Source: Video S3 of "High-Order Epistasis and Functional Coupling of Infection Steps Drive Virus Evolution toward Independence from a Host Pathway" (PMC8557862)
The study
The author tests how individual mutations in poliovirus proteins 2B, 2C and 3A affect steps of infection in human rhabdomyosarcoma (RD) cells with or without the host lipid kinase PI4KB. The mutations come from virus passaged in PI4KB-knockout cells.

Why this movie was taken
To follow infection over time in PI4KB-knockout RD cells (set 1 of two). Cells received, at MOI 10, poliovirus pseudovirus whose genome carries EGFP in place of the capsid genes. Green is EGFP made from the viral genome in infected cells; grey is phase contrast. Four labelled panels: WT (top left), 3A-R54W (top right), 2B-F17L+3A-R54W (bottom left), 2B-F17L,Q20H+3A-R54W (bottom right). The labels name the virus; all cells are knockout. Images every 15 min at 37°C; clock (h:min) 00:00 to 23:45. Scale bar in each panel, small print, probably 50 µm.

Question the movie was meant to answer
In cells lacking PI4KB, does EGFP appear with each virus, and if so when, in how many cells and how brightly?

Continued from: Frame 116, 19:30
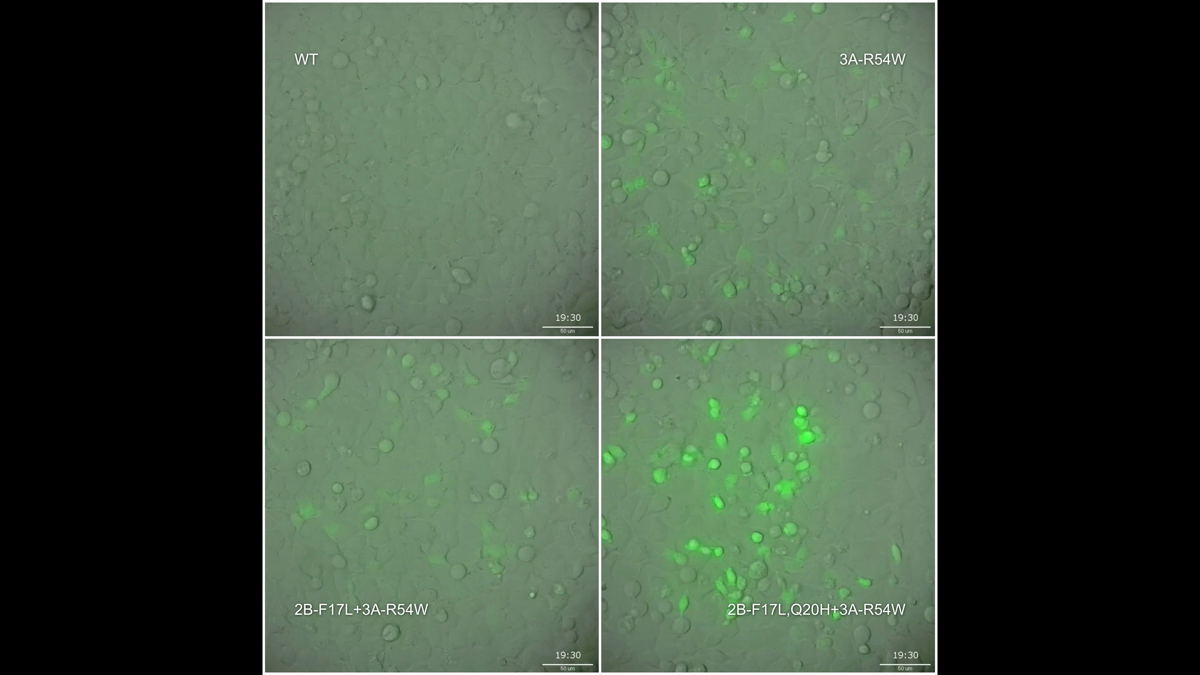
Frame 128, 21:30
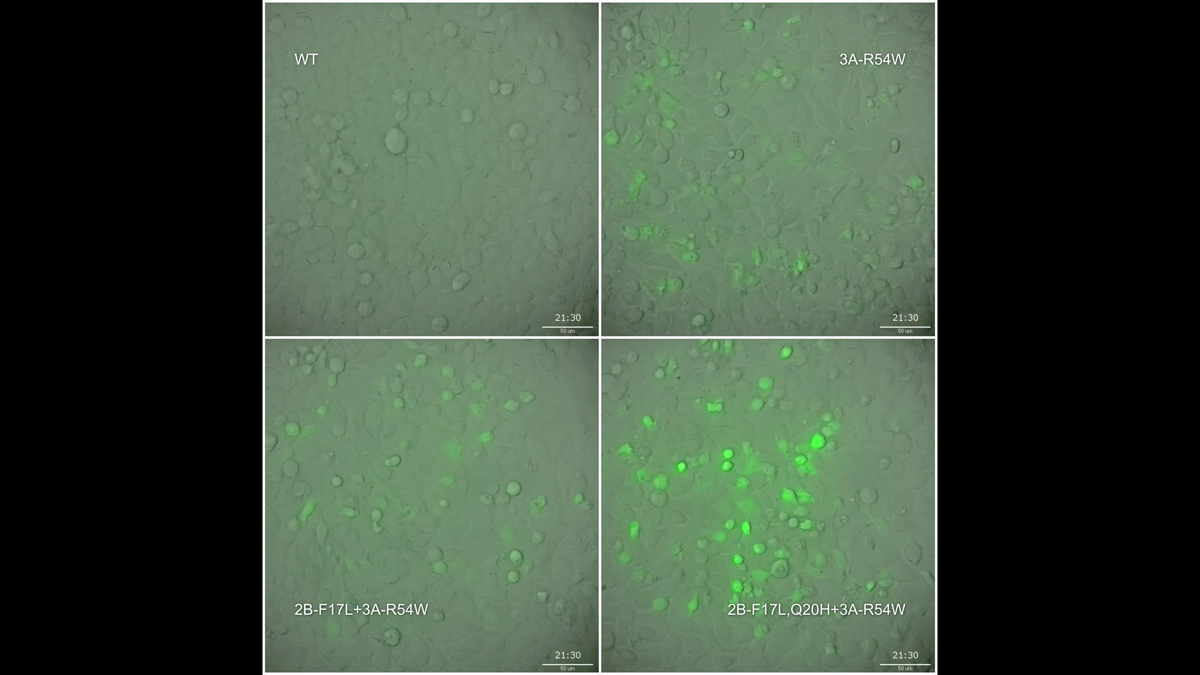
Triple-mutant infection is still turning over, with gains and losses nearly balanced: about 45–50 cells remain lit, as old infections fade and slower ones surface as faint, flat cells in the centre, while the sheet's total EGFP slips by about 6%. A ball at the top of a bright cluster holds its EGFP until 21:00, then is pale by 21:30, another late and abrupt loss. Cells nearby survive in that state much longer: one compact ball and a small elongated cell stay bright throughout the two hours, so rounding precedes membrane failure by a widely varying interval. A neighbouring flat, lit cell joins them only late, contracting between 20:30 and 21:00 into a second bright ball beside the first.

With 2B-F17L+3A-R54W, one diffuse flat cell narrows into a brighter, elongated body, and more of its roughly 25 lit cells are now compact. This virus is probably entering the same cytopathic phase, hours later and with weaker expression. In the 3A-R54W sheet, clearly lit cells hold near 30, many of them dim, granular clumps.

WT remains dark. Rounded cells reappear, including an unusually large, smooth one present from 20:00, perhaps a polyploid or arrested mitotic cell, without sign of viral expression.

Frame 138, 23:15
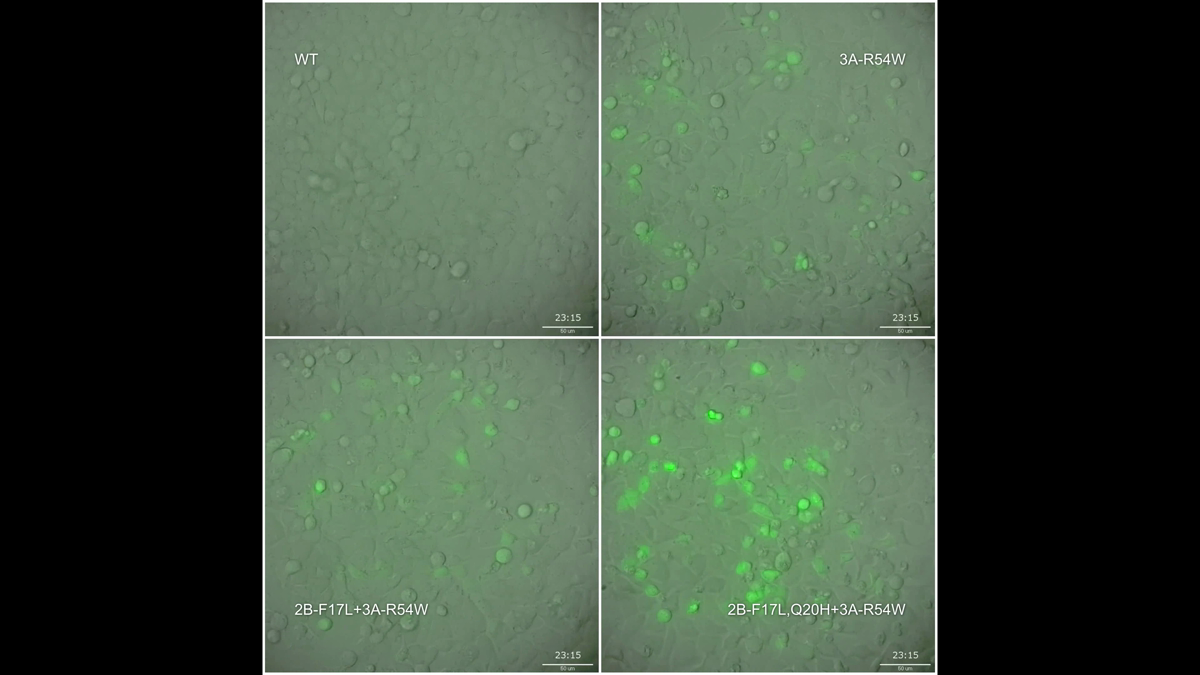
The triple-mutant infections keep turning over, with 45–50 cells lit. The two adjoining balls are still round and bright at 22:45, but the one that rounded at about 21:00 is small and lobed by 23:00, and its older partner, round since at least 19:30, is shrunken and angular by 23:15. Rounding therefore only postpones collapse, by about two hours in one cell and more than three in the other. The brightest cell of the upper cluster turns granular by about 22:15 and has largely disappeared by 22:45. Meanwhile, broad, flat cells are still surfacing, so slow infections probably continue to build up protein almost a day after inoculation.

With 2B-F17L+3A-R54W, the elongated cell noted at 21:30 contracts into a bright ball by 22:15–22:30, and a diffuse neighbour narrows. This supports delayed cytopathic change, although contraction also concentrates EGFP. 3A-R54W remains near 30 clearly lit cells, mixing compact cells with granular remnants.

WT stays dark. Its unusually large rounded cell elongates at 22:45, is replaced by two touching round cells at 23:00, and these are flattening by 23:15. That favours a mitosis prolonged to about three hours and then completed, so cells in the WT sheet can still divide.

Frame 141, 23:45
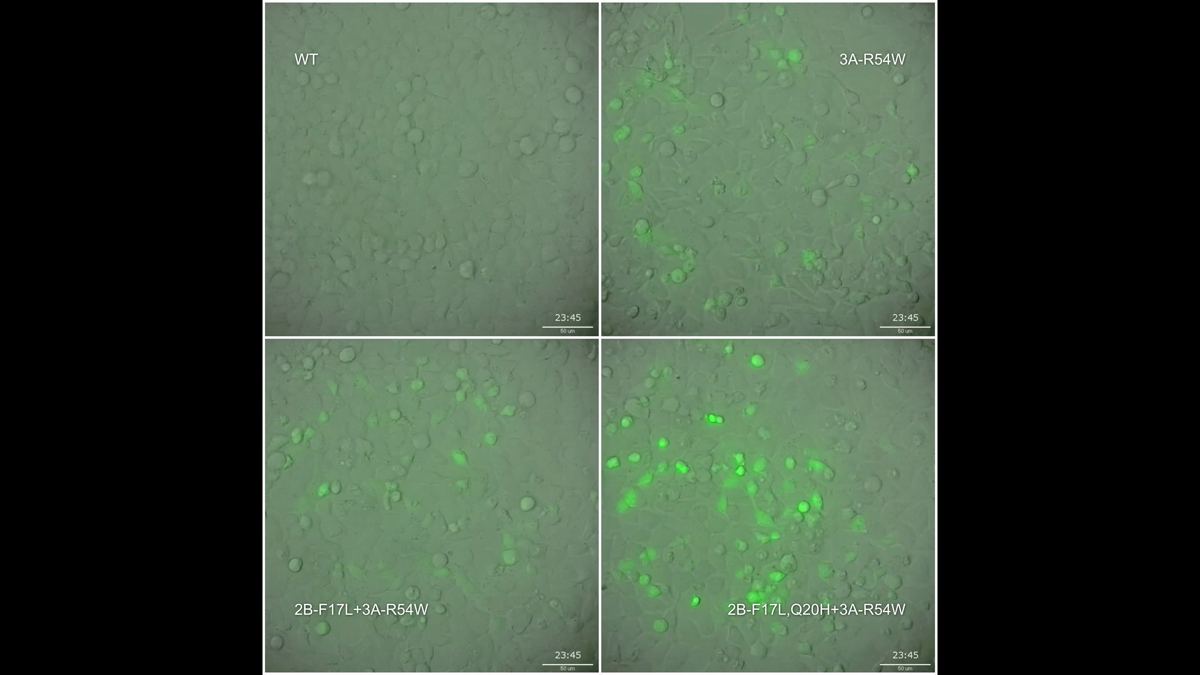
By the end, replication without PI4KB is still running in the triple-mutant infections, with close to 50 cells lit. Flat cells keep their EGFP while older ones fail: of the two adjoining long-lived balls, one persists only as a shrunken, angular, still bright body and the other as a dimmer, lobed one. Another ball, which rounded around 22:00, remains smooth and bright.

With 3A-R54W, a compact, bright clump loosens into dim, small bodies. In 2B-F17L+3A-R54W, the recently formed ball is irregular by 23:45 though only slightly dimmer, so its smooth rounded phase lasted little more than an hour. Each shows roughly 30 clearly lit cells, but endpoint counts omit infections already lost.

WT shows no EGFP through 23:45, while its rounded cells still turn over in a continuous sheet. That favours a block over delay, and the companion movie of PI4KB-containing RD cells supports it: there WT is the first virus to light up, from about 03:00. 3A-R54W suffices for inefficient expression, and adding Q20H to F17L makes it earlier, brighter and more frequent.

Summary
Poliovirus RNA is translated on entry, and its 2B, 2C and 3A proteins then help build membrane sites for RNA copying, normally using PI4P made by PI4KB. These cells lack that kinase, so strong EGFP probably means the genome is being copied without it. All four infections were silent at 03:00. The triple mutant showed faint cells by 06:00, nearly 30 lit cells by 09:00 and about 50 by 13:30. 2B-F17L+3A-R54W and 3A-R54W first showed weak cells around 07:00 and 08:15, and each climbed to roughly 30 clearly lit cells, mostly dimmer.

Many lit cells brightened while flat, then contracted into balls that later faded or fragmented, with clear losses from about 15:00; a few were already round before they lit. New flat cells kept appearing, so triple-mutant counts held near 50, while the sheet's EGFP peaked around 18:00 and fell by about a quarter. Because the genome lacks capsid genes, latecomers are probably slow initial infections rather than spread. WT stayed dark, its sheet continuous and its rounded cells turning over, some by visible division.

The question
Without PI4KB, WT gave no detectable EGFP through 23:45. 3A-R54W appeared by 08:15–08:30 and 2B-F17L+3A-R54W from about 07:00, both at first in few, dim cells. The triple mutant appeared by 06:00, in more cells and far brighter (09:00, 15:45, 23:45).

The movie answers clearly whether and when EGFP appears in these fields, but only partly how many cells and how brightly: counts are approximate, dying cells drop out, and rounding concentrates signal. F17L added no clear benefit to 3A-R54W. In the companion knockout movie, 2B-Q20H+3A-R54W had about 8 lit cells at 09:00 and 15 at 11:15 in a field of similar area, ahead of 3A-R54W but well behind the triple mutant, so the two 2B changes probably act together. In the companion movie of PI4KB-containing cells, WT appeared at about 03:00, 3A-R54W at 03:30, 2B-F17L+3A-R54W at 04:30 and the triple mutant at 05:00. WT pseudovirus is therefore infectious when PI4KB is present, while the knockout delays the triple mutant by only about an hour. Each virus and cell type is one field, so exact ratios are unproven.

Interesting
Onset varied by many hours, and many triple-mutant cells stayed dark despite MOI 10. Establishing replication sites may be a chance event, or depend on cell cycle or leftover PI4P from other kinases. Modelling of single poliovirus-infected HeLa cells also places much of the variation in early steps (PMC8100109). The variation is clear; its cause here is a guess. Single-cell RNA FISH with PI4P and cell-cycle markers could test it.

Some balls kept EGFP for hours while others collapsed within 15 minutes, several blebbing. Infected cells may die by different routes, including apoptosis. I am confident of the different fates but not the mechanism. Caspase reporters, membrane-impermeant dye and a caspase inhibitor would separate them.

Many dark cells in the 3A-R54W sheet look thin and spindly by 19:30 and 23:45, while the WT sheet stays cobbled. Survivors may be stretching into space left by dead cells, or carrying infection below EGFP detection. I am moderately sure of the shape change. Staining for viral RNA, with density-matched uninfected controls, could distinguish these.

